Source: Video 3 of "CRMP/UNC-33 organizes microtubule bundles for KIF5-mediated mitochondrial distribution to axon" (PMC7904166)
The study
The authors use the PVD sensory neuron of living C. elegans, which has an anterior dendrite, a posterior dendrite and an axon, to test how motors and transport regulators, including CRMP/UNC-33, affect where mitochondria go.

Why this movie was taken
It shows mitochondria over time in an unc-33 mutant (the paper's allele is mn407, a null), for comparison with a wild-type movie. Worms were mid-L4, immobilised with levamisole. The strain carries ntuIs1: TOMM-20::GFP (green) marks mitochondria in PVD; its red membrane marker (myr-mCherry) is not visible here. The paper does not say what the many round green spots away from the neuron are. Single panel, Airyscan confocal; by the paper's convention anterior is left and ventral is down. The printed clock runs from 0 to 7 min 44 s over 40 frames, about 12 s apart if evenly spaced (the methods say 30–40 s per frame for 10 min). Scale bar 5 µm.

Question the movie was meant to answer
How do mitochondria in and around the PVD cell body behave over several minutes in this mutant, in shape, size, movement and position?

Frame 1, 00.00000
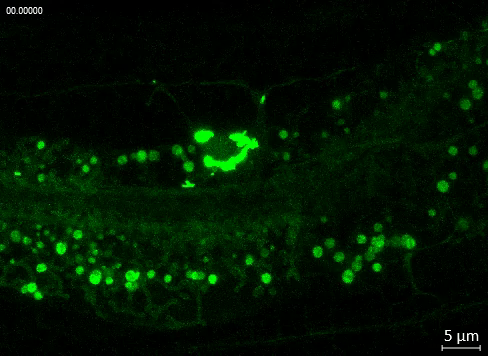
PVD is a sensory neuron with one axon and two main dendrites, anterior and posterior, that branch repeatedly beneath the worm's skin. Its mitochondria supply ATP and buffer calcium locally, so motors must carry some of them out of the cell body along microtubules. Work elsewhere shows that UNC-33/CRMP helps anchor and organise neuronal microtubules, which lets cargo be sorted between axon and dendrites (PMC7159925). This unc-33 null therefore tests how mitochondria are distributed and move when that organiser is missing.

TOMM-20::GFP, on the mitochondrial outer membrane, shows most of the neuron's clear signal packed into the cell body. There the mitochondria form a thick, irregular crescent and a separate dorsal-anterior clump around a dim centre, probably the nucleus. They are too crowded or too bright to tell a fused network from closely packed organelles. A short rod sits in the stalk just dorsal to the soma, below its fork, and a small spot lies in the fork's long anterior arm; both are probably mitochondria in neurites. A small forked body lies just anterior and ventral to the soma, but its process is unclear. Well anterior to it, a short rod much thinner than its round neighbours is probably another PVD mitochondrion. The faintly visible neurites otherwise look empty.

The many round bodies away from PVD are unidentified; they could be autofluorescent gut granules, so I would not count them as PVD mitochondria. Movement cannot be judged yet.

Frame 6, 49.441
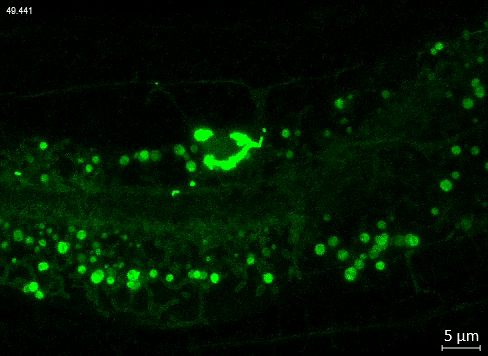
The unc-33 neuron can still remodel and move mitochondria, but only at the edges of a mostly stationary somatic mass. The forked mitochondrion anterior and ventral to the soma straightens into a curved thread, then becomes two pieces by about 25 s. The piece nearer the soma rounds up and stays, while the other moves anteriorly and ventrally by about 1.4 µm. This looks like fission, probably by DRP-1, followed by motor-driven movement, although a thin bridge could be too dim to see.

At the posterior end of the crescent, a thin tubule extends from the mass, first pointing ventrally and then swinging dorsally. Motors may be pulling it along microtubules. The rod in the dorsal stalk compacts, then by 12 s stretches around the fork into the start of the anterior arm, about 1.6 µm further out. It shrinks to a spot there and is gone by 49 s, when a new dot lies beside the tubule's tip. The dot may be that mitochondrion returning to the soma or a fragment of the tubule; 12-s sampling cannot decide. Further along the anterior arm, the small spot shuffles both ways by less than 1 µm, with no net progress.

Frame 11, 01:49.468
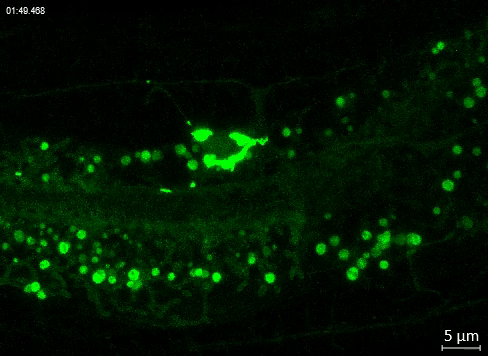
Losing UNC-33 has not stopped transport: single small mitochondria make short, intermittent steps while the somatic crescent holds its place. The moving piece anterior and ventral to the soma stays compact until 1:37, then stretches into a rod and advances anteriorly by over 1 µm in one interval. It lies lengthwise, as expected if motors pull it along microtubules, while its former partner stays put. The spot in the anterior arm of the dorsal branch, nearly stationary at first, also shifts about 1 µm anteriorly, mostly around 1:25–1:37. Work elsewhere finds microtubule polarity in PVD's anterior dendrite disturbed without UNC-33 (PMC7159925), so direction alone cannot identify dynein or kinesin.

From 1:37 a small mitochondrion sits in the thin process dorsal and anterior to the soma; it probably left the adjacent clump, although its separation was not seen. The posterior tubule swings dorsally toward the dot, forks, then curls and kinks but stays attached. The dot is no longer separate from 1:25, so it may have fused with the tubule or left focus.

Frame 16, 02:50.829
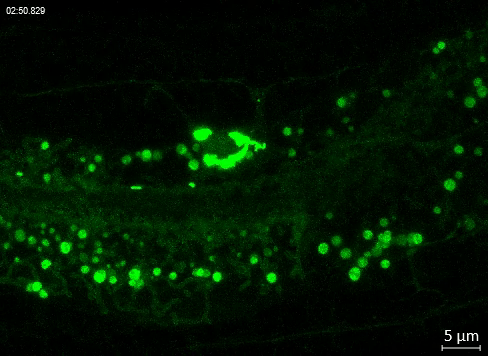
The unc-33 neuron moves mitochondria both away from and probably toward the soma, so missing UNC-33 has not abolished motor-driven transport. The spot in the dorsal branch's anterior arm pauses until 2:14, then vanishes there as a similar spot appears about 10 µm closer to the soma. If it is the same mitochondrion, it reversed and covered that distance at roughly 0.8 µm/s or more, a plausible motor speed; a different one coming into focus is also possible. That spot creeps about 0.6 µm closer by 2:38, and by 2:51 a spot lies in the stalk leading to the soma, so it probably turned at the fork.

The ventral-anterior rod advances nearly 4 µm away from the soma, mostly in one step of nearly 3 µm, then slows and stalls. Its former partner only briefly changes shape. The small mitochondrion beside the dorsal-anterior clump moves outward by nearly 2 µm, becomes a beaded streak nearer the clump, then disappears. At 2:38 a short, faint thread still reaches from the clump into the process, which favours a return to the clump over a loss of focus. The posterior tubule extends, forks and recoils without visibly releasing a mitochondrion, while the somatic mass stays put.

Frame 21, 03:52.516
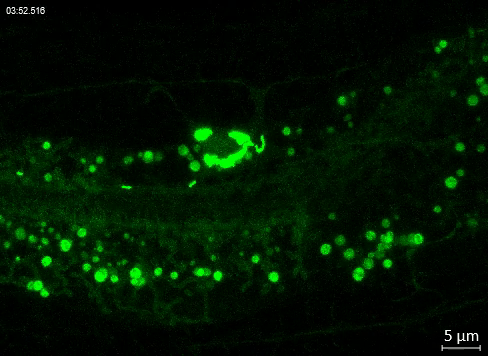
The unc-33 neuron can reverse a mitochondrion's direction mid-run. The ventral-anterior rod backs up just over 1 µm toward the soma by 3:15, then turns and travels about 2.5 µm anteriorly by 3:52, staying rod-shaped and lengthwise on its track. Opposing kinesin and dynein on one organelle could do this, or one motor switching between microtubules of mixed polarity; the movie cannot separate these. Its former partner stays in place but stretches from a dot into an oblique rod from about 3:15, so its remodelling is not coupled to net transport.

The posterior tubule repeatedly folds and opens while its base stays anchored: a loop at 3:03–3:15, a hook at 3:27, a loop again at 3:40, then a long hook with its tip dorsal. A motor-pulled or dragged tip probably touches its own shaft without lasting fusion. Its neck looks thin, but no release is evident.

The stalk spot holds still until 3:15, then disappears; it may have entered the soma, but no arrival is seen. The somatic mass stays put.

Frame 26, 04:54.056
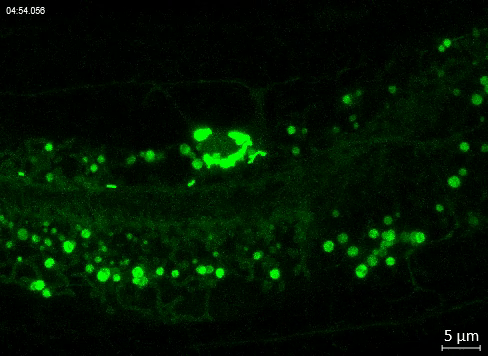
The unc-33 neuron now appears to release a mitochondrion from its somatic mass. The posterior tubule's thin neck is lost by 4:05, leaving a kinked rod about 0.7 µm from the crescent, and the gap widens to about 1.4 µm by 4:29. DRP-1-driven fission would explain this, though a bridge too thin or out of focus could remain. The freed piece does not enter a neurite. By 4:42 it has swung about 90° and its near end points back toward the crescent, shifting ventrally by 4:54. That end overlaps a dimmer round body lying against the soma, which drifts with the other round bodies and is probably not PVD's. A gap of about 0.8 µm still separates the mitochondrion from the crescent, so no rejoining is shown. Release alone is therefore not export; probably a motor must also engage a track leading out.

The ventral-anterior rod runs nearly 2 µm anteriorly by 4:05, backs up about 1 µm, then creeps forward again, so its reversals recur. Its former partner shortens around 4:17 and re-elongates in place. The round bodies drift together slightly posteriorly while PVD's soma stays put, supporting their location in another tissue.

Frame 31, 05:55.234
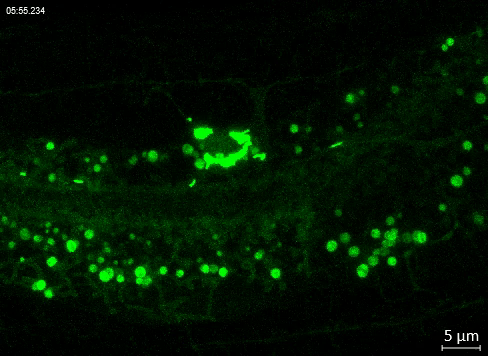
The unc-33 neuron has now apparently exported a mitochondrion. The freed piece beside the crescent folds into a compact body at 5:06. By 5:18 a rod about 1.3 µm long lies posterior to it, while a smaller remnant stays near the crescent. Fission of the freed piece probably produced the rod: the piece loses nearly as much bright area as the rod contains, although the split fell between frames. Unlike the remnant, the rod keeps travelling posteriorly, covering about 7 µm by 5:55 at roughly 0.2 µm/s. It stays rod-shaped and turns slightly dorsally to line up with a faint process, so a motor has probably engaged a track there. Export is therefore still possible without UNC-33, although the somatic mass barely shrinks. At 5:55 a short, thin tubule pokes from the crescent's dorsal edge, so the mass still remodels.

The ventral-anterior rod makes its longest run yet, nearly 6 µm anteriorly by 5:18, then reverses and creeps back just over 1 µm, more than the tissue drift. Its former partner bends but stays in place. At 5:55 a small spot appears in the thin process beside the dorsal-anterior clump, perhaps another mitochondrion leaving it.

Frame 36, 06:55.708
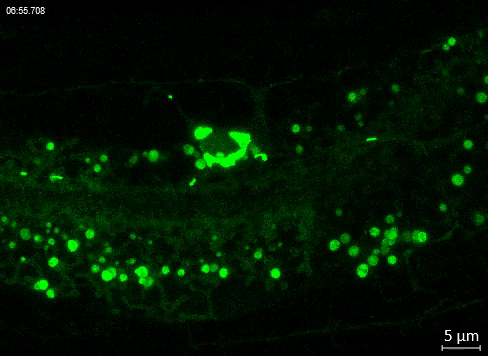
The unc-33 neuron now has three mitochondria moving outward from the soma, so transport continues along several paths without UNC-33. The small mitochondrion beside the dorsal-anterior clump waits until 6:07, then travels outward along its thin process in even steps, covering nearly 4 µm by 6:43 at about 0.1 µm/s before pausing. Its persistent run along the process supports the earlier suggestion of an export, though its separation from the clump was not seen.

The exported posterior rod advances about 2 µm by 6:07, slips back nearly 0.7 µm by 6:19, then gains another 3 µm before slowing. Opposing motors or mixed microtubule polarity could explain the reversal; either way, the rod stays engaged with its track.

The ventral-anterior rod resumes anterior travel, netting about 3 µm. Its former partner barely moves. The tubule remnant stretches, folds, compacts and hooks again beside the crescent without leaving, and the somatic mass remains in place.

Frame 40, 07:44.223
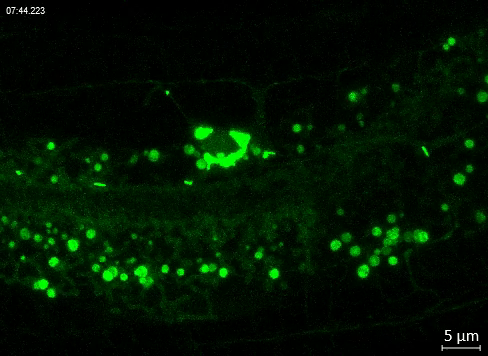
The unc-33 neuron ends the movie moving mitochondria in opposite directions at once. The exported posterior rod travels another 7 µm or so, in alternating long and short steps of up to 3 µm, and reaches about 22 µm from the crescent. It turns from lengthwise to steeply ventral while staying a rod, where the faint posterior process gives off a ventral branch, so motors are probably pulling it into that branch.

The ventral-anterior rod instead pauses until 7:07, then makes its longest return, nearly 6 µm toward the soma at up to about 0.2 µm/s. Distance already gained is therefore not secured. A short rod further anterior, parked almost all movie and probably in the same process, shifts about 1 µm anteriorly by 7:19, so parked mitochondria can still move. The former partner pivots to lie lengthwise in the last step, perhaps engaging a track.

The small mitochondrion in the thin dorsal process gains about 1 µm, then slips back slightly. The tubule remnant compacts and re-extends, now over 2 µm clear of the crescent. The somatic mass has hardly moved in nearly 8 minutes, so motility persists without UNC-33 but few mitochondria leave. That alone is not a defect: in the paper's wild-type movie the somatic mass also stays in place and only one mitochondrion clearly leaves in 10 min.

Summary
PVD relies on motors to carry mitochondria from its soma along microtubules into its axon and dendrites. In this unc-33 null, TOMM-20::GFP shows most of the clear PVD signal in a somatic crescent and clump that hardly move for 7 min 44 s, while a few mitochondria at the edges remodel and travel. A forked mitochondrion beside the soma apparently divides by 25 s. One piece stays near its starting place, while the other runs anteriorly, with several reversals, and is returning at the end. A spot in the anterior arm of the dorsal branch probably reverses and runs toward the soma after 2:14.

The posterior tubule bends, folds into loops and apparently loses its connection by 4:05. The freed piece swings back beside the crescent by 4:42 without visibly rejoining it. By 5:18 it has probably shed a rod, which reaches about 22 µm from the crescent by 7:44 and turns into a ventral branch. From 6:07 a small mitochondrion travels outward beside the dorsal-anterior clump. Fission and transport therefore both appear possible without UNC-33. The microtubule and motor mechanisms are inferred.

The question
The movie answers partly. It clearly shows that somatic mitochondria stay in a large, nearly fixed mass (compare 0:00 and 7:44), while small rods and spots move intermittently in both directions. The ventral-anterior rod shows this at 1:49, 3:52, 5:55 and 7:44; the posterior rod's export shows at 5:55 and 7:44. Shape changes are greatest in the tubule and the stationary former partner. Net movement is mixed, and the soma is not visibly depleted.

The paper's wild-type movie shares the main behaviours: a fixed somatic mass, a posterior tubule that detaches by 5:43, and a released mitochondrion that turns into a ventral process, apparently divides and partly returns. There the tubule is straight and the released piece about 5 µm long, against a folding tubule and a 1.3 µm rod here. With one animal each and 43-s sampling in the wild type, this cannot show whether export, speed or distribution is abnormal. Nor can the movie firmly assign processes as axon or dendrite, prove fission or fusion, or identify the motors.

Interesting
1. The products of the freed tubule have different fates: most of it lingers beside the crescent, whereas the rod it probably sheds leaves. Export may require capture by a track after fission. Confidence is moderate, because both separations fell between frames. In wild-type PVD, only about a third of tubule extensions lead to fission and transport (PMC7782850), so failed attempts are normal. Faster volumetric imaging with labelled microtubules, and a drp-1 mutant, would test this.

2. The two pieces of the forked mitochondrion behave differently: one travels many micrometres, while its partner bends and stretches within a small area. The partner may be tethered or lack active motors. The difference is clear, but its cause is a guess. Tagged motors, Miro/TRAK perturbation and photoconversion could test it.

3. The ventral-anterior rod reverses repeatedly and gives up nearly 6 µm near the end. Motor competition or mixed-polarity microtubules could explain this. I am confident of the reversals, but the wild-type mitochondrion also turns back, so they need not come from UNC-33 loss. Tracking alongside EBP-2 comets in wild type and mutant, at the same frame rate and with partial loss of kinesin-1 or dynein, would help separate the explanations.

